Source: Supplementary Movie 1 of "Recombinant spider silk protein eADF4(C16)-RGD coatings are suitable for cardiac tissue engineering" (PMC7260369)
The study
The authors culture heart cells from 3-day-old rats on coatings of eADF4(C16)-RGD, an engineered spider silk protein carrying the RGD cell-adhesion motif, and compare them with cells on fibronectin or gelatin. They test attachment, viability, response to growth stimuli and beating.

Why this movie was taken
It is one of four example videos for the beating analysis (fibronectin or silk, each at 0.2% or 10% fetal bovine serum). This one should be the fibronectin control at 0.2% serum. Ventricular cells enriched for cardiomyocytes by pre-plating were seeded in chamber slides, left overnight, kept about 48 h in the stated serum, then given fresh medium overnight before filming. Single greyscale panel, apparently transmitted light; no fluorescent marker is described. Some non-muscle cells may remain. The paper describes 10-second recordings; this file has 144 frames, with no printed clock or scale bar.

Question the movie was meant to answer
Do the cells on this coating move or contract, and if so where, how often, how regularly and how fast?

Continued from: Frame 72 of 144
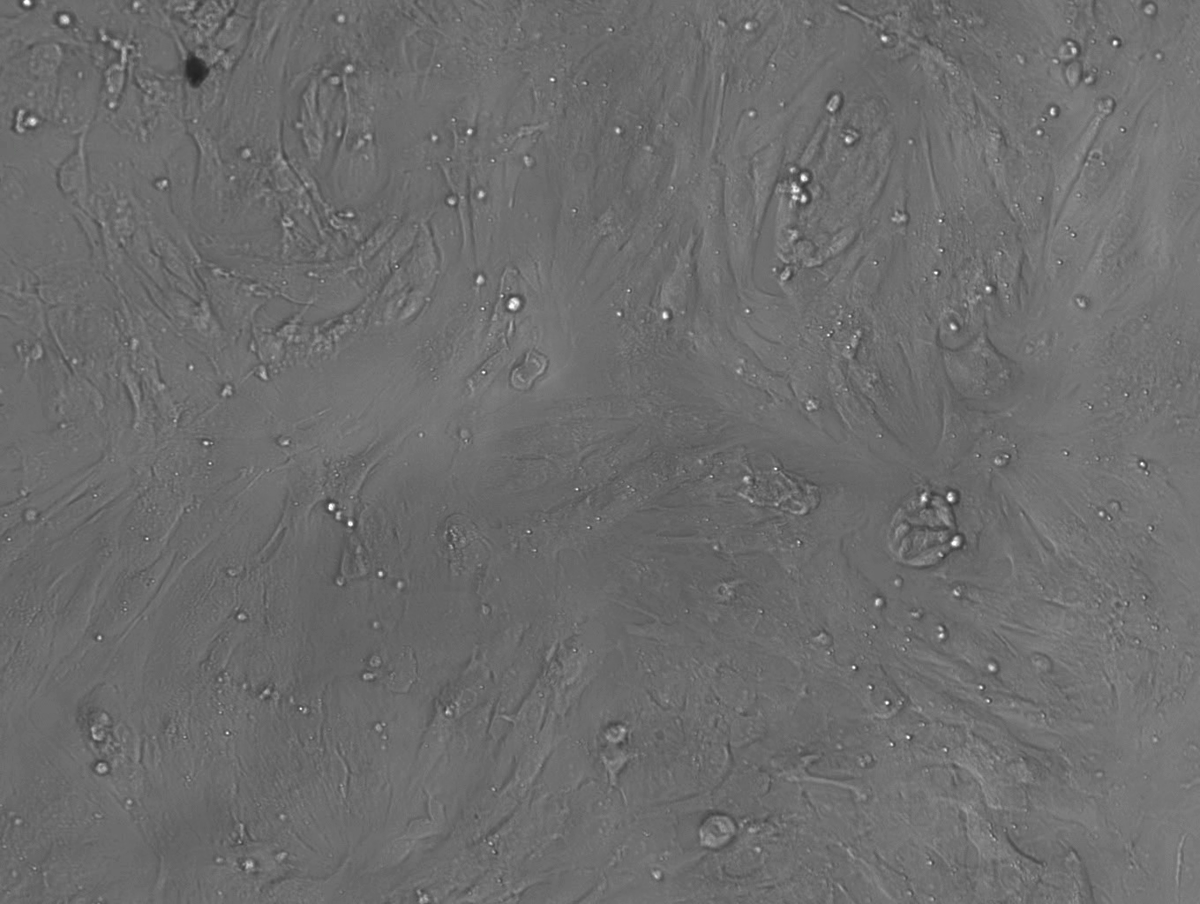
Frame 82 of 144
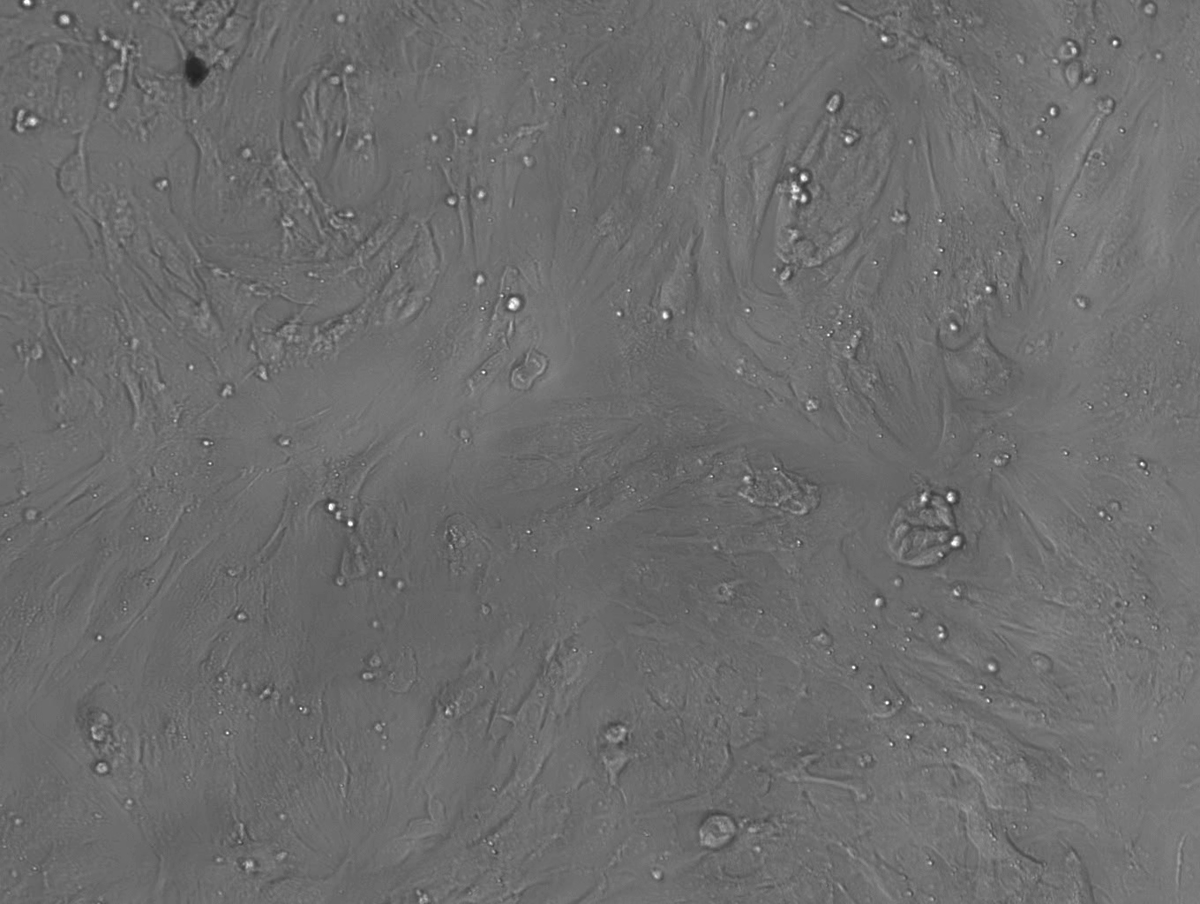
The myocytes are back in diastole. From frame 72 to 82 the last tenth of the recoil fades, and the wrinkled central cell, the compact beaded cell and the small bodies on the spread cells beyond it then stay in place, with no shift above frame-to-frame flicker.

The layer has returned to the same position it held before each of the three twitches, so repeated pulling has not displaced the cells or visibly loosened their attachments. Calcium is probably low and most cross-bridges detached, although steady tension in the bundles, for example from non-muscle myosin, could persist and would not show as movement. If the file spans 10 s, the active part of each cycle takes about half a second and rest takes the remaining 1.6 s or so; the cells are therefore at rest for most of the time. If pacing stays regular, the next beat should come near frame 96.

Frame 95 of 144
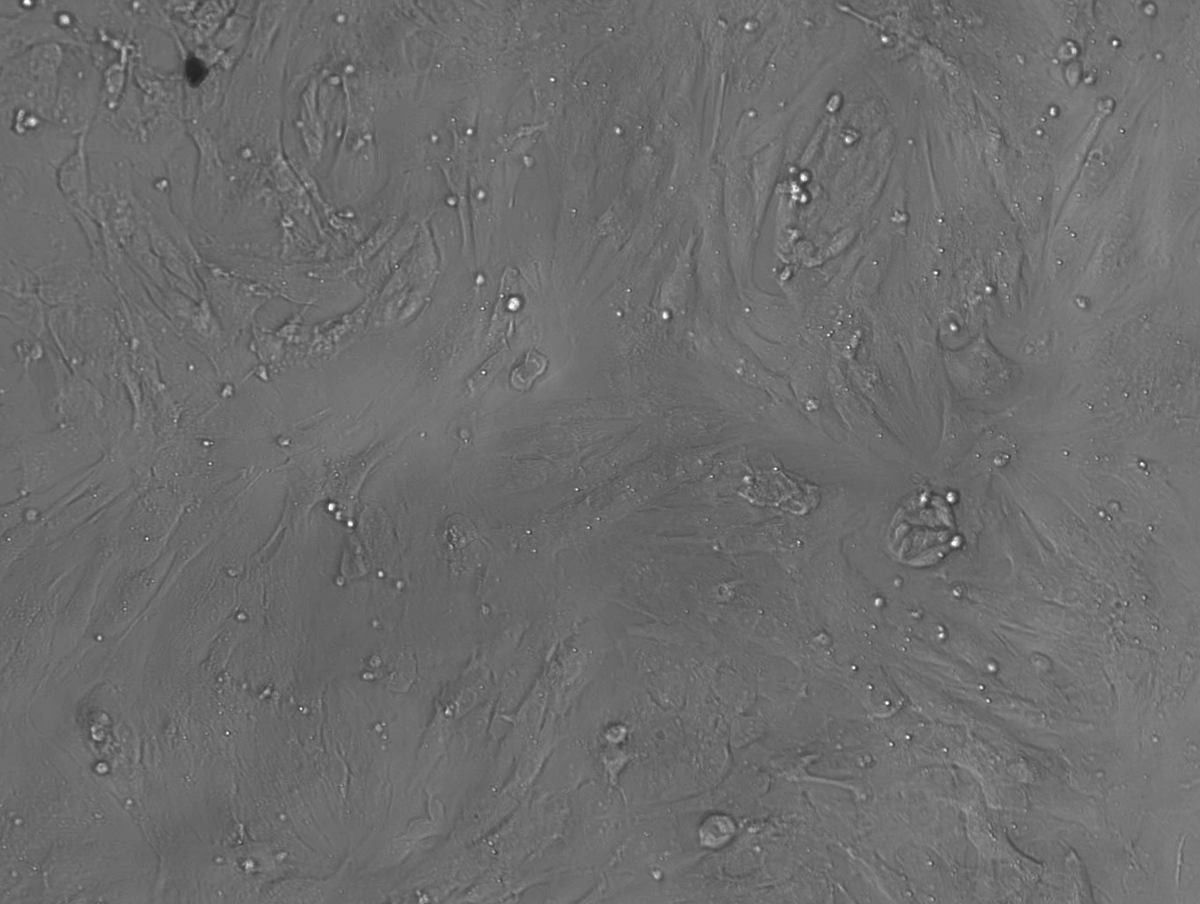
The myocytes remain in diastole, and the layer makes no movement from frame 82 to 95. The wrinkled central cell, the compact beaded cell and the small bodies on the spread cells beyond it keep their spacing, with nothing above frame-to-frame flicker, and no part of the layer twitches on its own.

If the file spans 10 s, about 2.1 s have passed since the third onset near frame 65, so the pause is now as long as the earlier ones and a beat is due. A quiet field matters here: uncoupled myocytes would tend to beat at their own rates and fill the gaps between shared beats. Their absence fits a layer in which one source captures all the excitable cells, although myocytes too weak to move their surroundings would escape notice. Pacing cells are probably drifting slowly toward threshold.

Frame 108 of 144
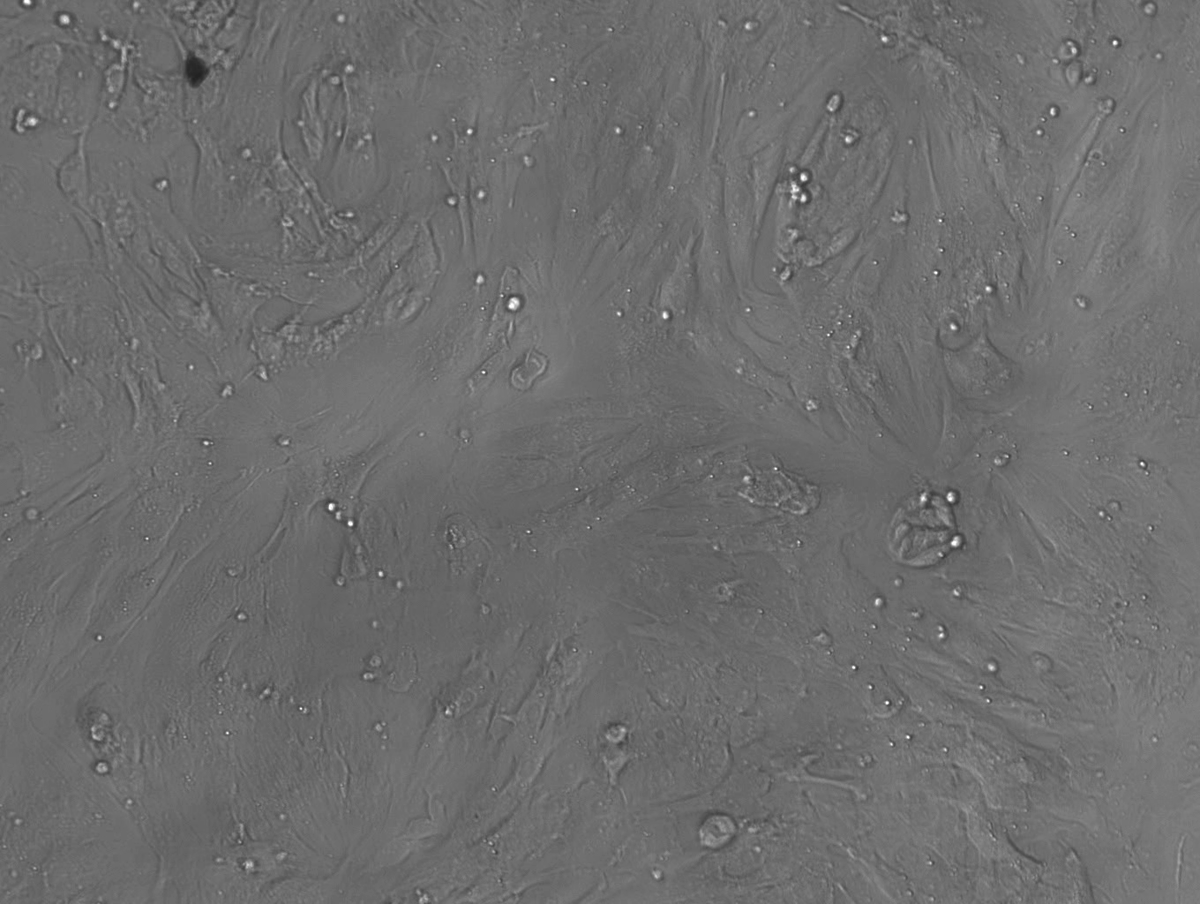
The myocytes beat a fourth time, when predicted. They are half shortened at frame 96, reach full displacement near frame 98, are half relaxed just before frame 101 and nearly back by frame 104, after which the layer stays still through frame 108. Spread cells below and to the right of the compact beaded cell again move away from it and return, the wrinkled central cell does the opposite, and the beaded cell barely moves.

Three intervals of about 31 frames, near 2.2 s or 28 per minute if the file spans 10 s, now show slow and steady pacing. Size, duration and the map of movement also repeat closely. All parts of the layer rise together, within roughly 10 ms by interpolation. In other rat co-cultures excitation travels at about 17 cm/s (PMC9713696), crossing a millimetre in about 6 ms, so such synchrony fits electrical spread, probably through gap junctions from one pacemaker group. If so, another beat is due near frame 127.

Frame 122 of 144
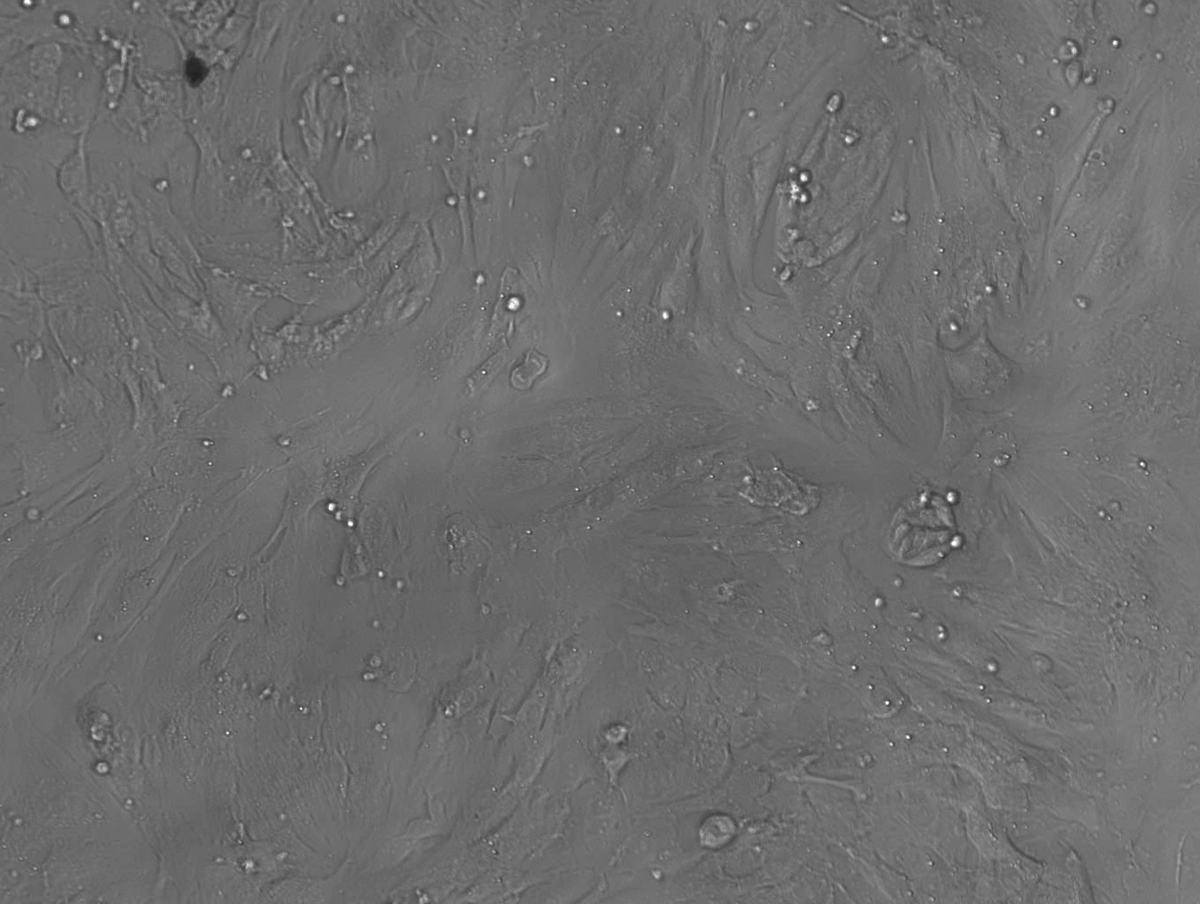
The myocytes are in diastole. From frame 108 to 122 the compact beaded cell, the wrinkled central cell, the spread cells at the upper left and the bead chain on the narrow cell keep their positions, with nothing beyond frame-to-frame flicker. If the file spans 10 s, the layer has now been still for about 1.2 s since the fourth twitch settled near frame 104, with no early extra beat and no slow creep.

This pause matches those after the first three twitches. The absence of extra beats, which spontaneous calcium waves or a second pacemaker group could produce, suggests that calcium stays low and that the dominant source is not challenged. Slow diastolic depolarisation probably sets the length of the pause. The next beat, due near frame 127, will test whether the interval is really constant.

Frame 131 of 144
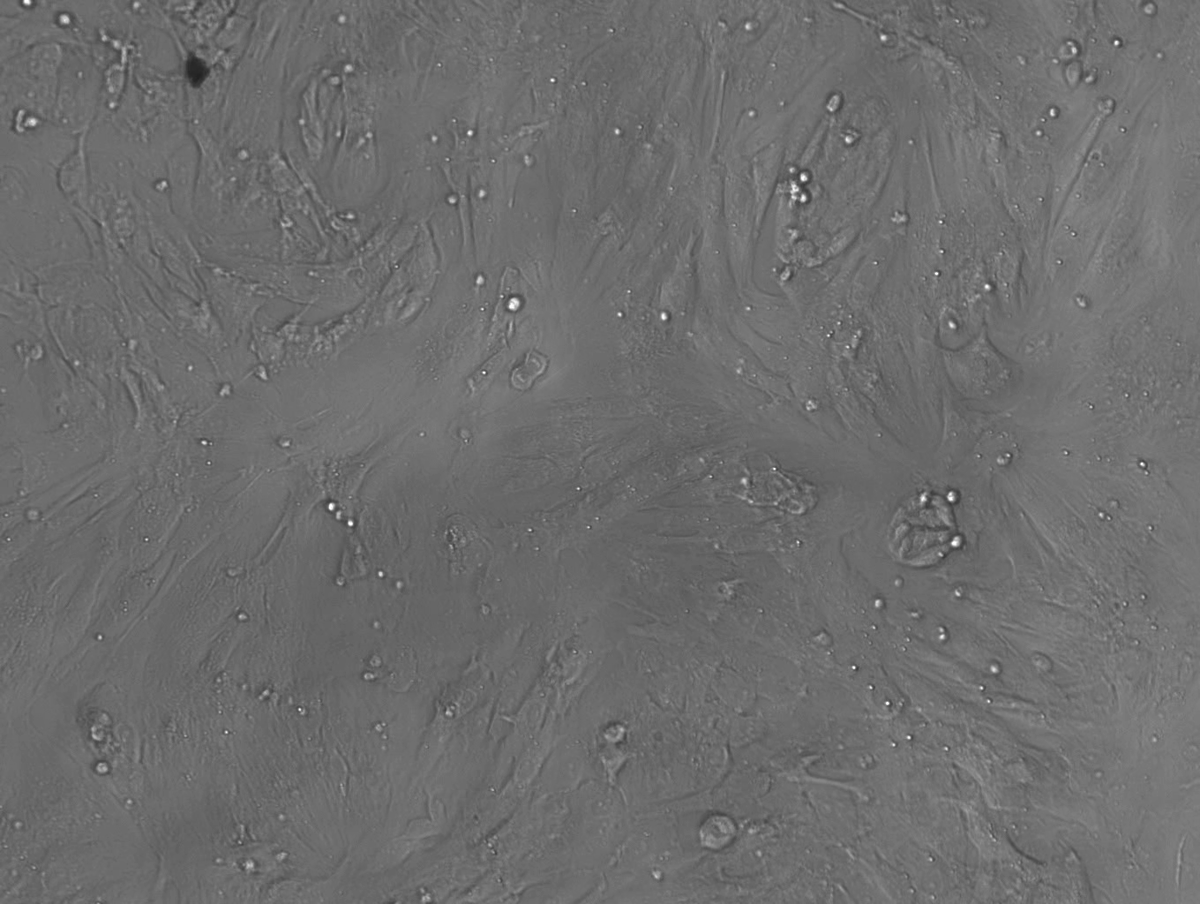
The myocytes shorten for a fifth time, on the predicted schedule. The layer holds still through frame 126. At frame 127 it has made about two fifths of its movement, it is near its full displacement by frame 128, and it holds there through frame 130. Spread cells below and to the right of the compact beaded cell move away from it, while the wrinkled central cell moves the other way; the beaded cell hardly moves. At frame 131 most of the pull remains but the first release has begun, so calcium is probably already falling.

Four successive intervals all lie within about a hundredth of 31 frames, near 28 per minute if the file spans 10 s. With the same cells moving in the same directions each time, this suggests one dominant pacemaker region driving the same contractile cells. Several separate places where neighbours draw together, with stretched strips between them, indicate that many cells shorten rather than one cell dragging a passive sheet.

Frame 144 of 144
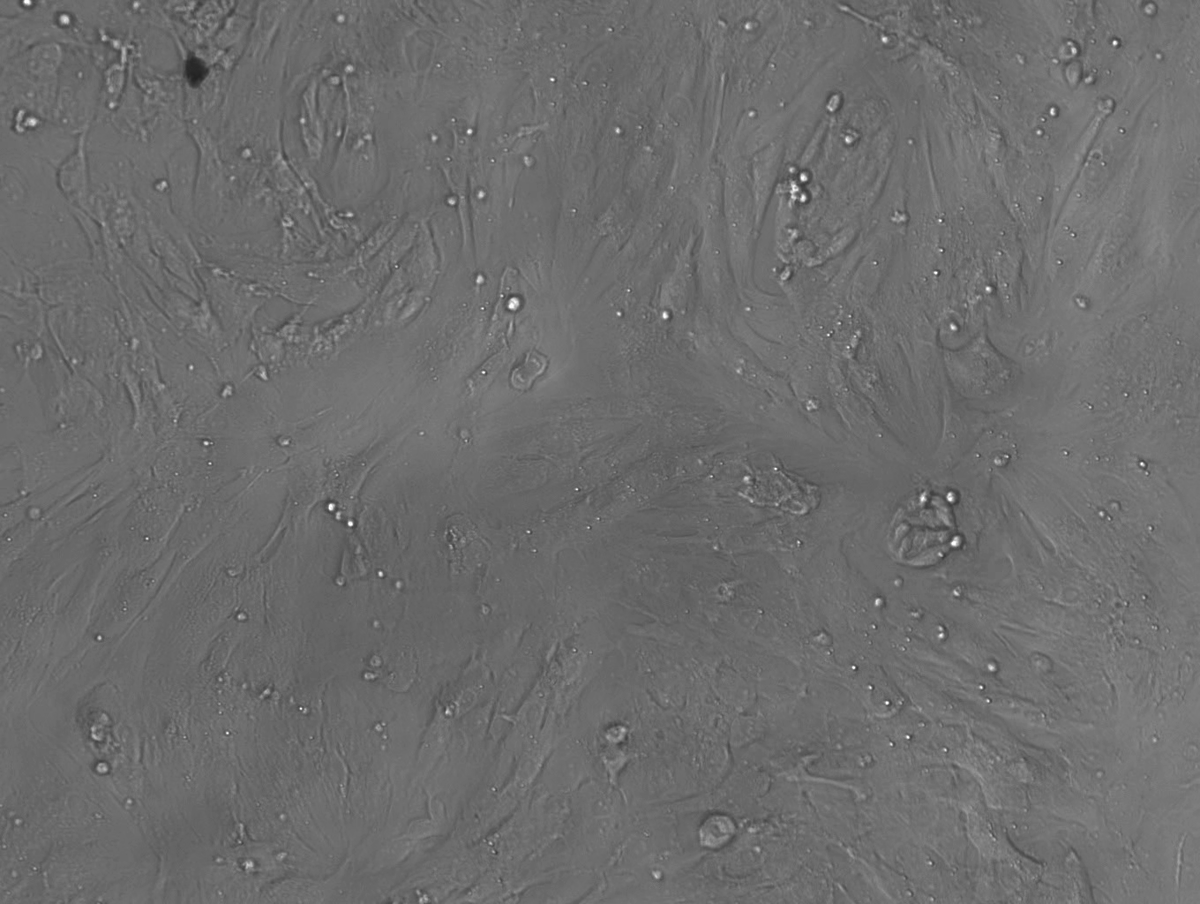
The myocytes relax, completing the fifth twitch. From frame 131 the spread cells beyond the compact beaded cell return toward it, the wrinkled central cell comes back from the other side, and the upper-left groups return to their resting places. Half of the pull is gone just before frame 132 and nine tenths by frame 134; the layer then rests through frame 144, as expected if calcium reuptake and extrusion release cross-bridges and strained adhesions recoil.

Five twitches with equal intervals, similar size and the same opposed, reversible pattern leave stage drift and recording artefacts unlikely. The culture therefore beats slowly and regularly, roughly 28 per minute if the file spans 10 s, with weak shortening that moves more than half of the layer measurably. The final position matches earlier rest, so beating over this recording leaves no lasting displacement. Which cells pace, and whether serum or coating sets the slow rate, cannot be resolved from this movie alone.

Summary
Neonatal rat heart cells, probably myocytes with some remaining fibroblasts, form a spread layer that beats five times. Twitches start near frames 3, 34, 65, 96 and 127. If the file spans 10 s, these onsets fall near 0.1, 2.3, 4.4, 6.6 and 8.8 s. Each shortens within about 0.1 to 0.2 s, lasts about 0.33 s at half height and is nine tenths relaxed within 0.5 to 0.6 s, a little longer for the first. Between beats the layer rests in the same position.

The displaced state is always the brief one and the long quiet state matches frame 1, so outward displacement around the compact beaded cell is contraction and the inward return is relaxation.

In heart cells generally, pacemaker depolarisation triggers calcium release and sarcomere shortening, then calcium clearance permits recoil. The fast rise and fall at about half that speed fit this sequence, but neither voltage nor calcium was recorded.

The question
The cells contract, over much of the field: more than half of the layer moves measurably, with the clearest shifts to the right of and below the compact beaded cell, in the wrinkled central cell and at the upper left. The rate is about 28 per minute (0.46 Hz), assuming a 10 s file, and very regular: four intervals lie within about a hundredth of 31 frames. The same map of movement repeats in every beat at nearly constant size. Movement is weak, at most about a twentieth of the beaded cell's width in the tracked bodies; without a scale bar, absolute speed cannot be given, but shortening is about twice as fast as relaxation at its quickest.

The condition is uncertain. The order of the four files fits the 10% serum fibronectin culture better than the 0.2% one. The other fibronectin movie shows only three twitches, about 51 and 43 frames apart and nearly twice as long. Serum is known to speed beating of neonatal rat myocytes (PMC4190898), which fits, but one movie per condition cannot show an effect of coating or serum.

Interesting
First, the layer around the compact beaded cell, near the fan-shaped bundles' focus, is stretched during each twitch, while neighbours draw together in several separate places elsewhere. The stretched region may be compliant and fibroblast-rich, pulled by surrounding myocytes. I am confident of the direction and unsure of the cause. Traction force microscopy, followed by staining for α-actinin and vimentin, would test it.

Second, the compact beaded cell barely moves. It could be dying or uncoupled, but it lies where displacement changes direction, so opposing pulls may simply cancel there. Confidence is low; a viability dye and dye transfer through gap junctions would separate these.

Third, widely separated cells start together, within roughly 10 ms by interpolation, and no part of the layer beats between shared beats. In other rat co-cultures excitation travels at about 17 cm/s (PMC9713696), fast enough for this. One pacemaker region driving coupled myocytes is more likely than a few cells dragging a passive sheet, because shortening sites are scattered. Confidence is moderate; faster calcium imaging, with and without a gap-junction blocker, would show the order of activation.

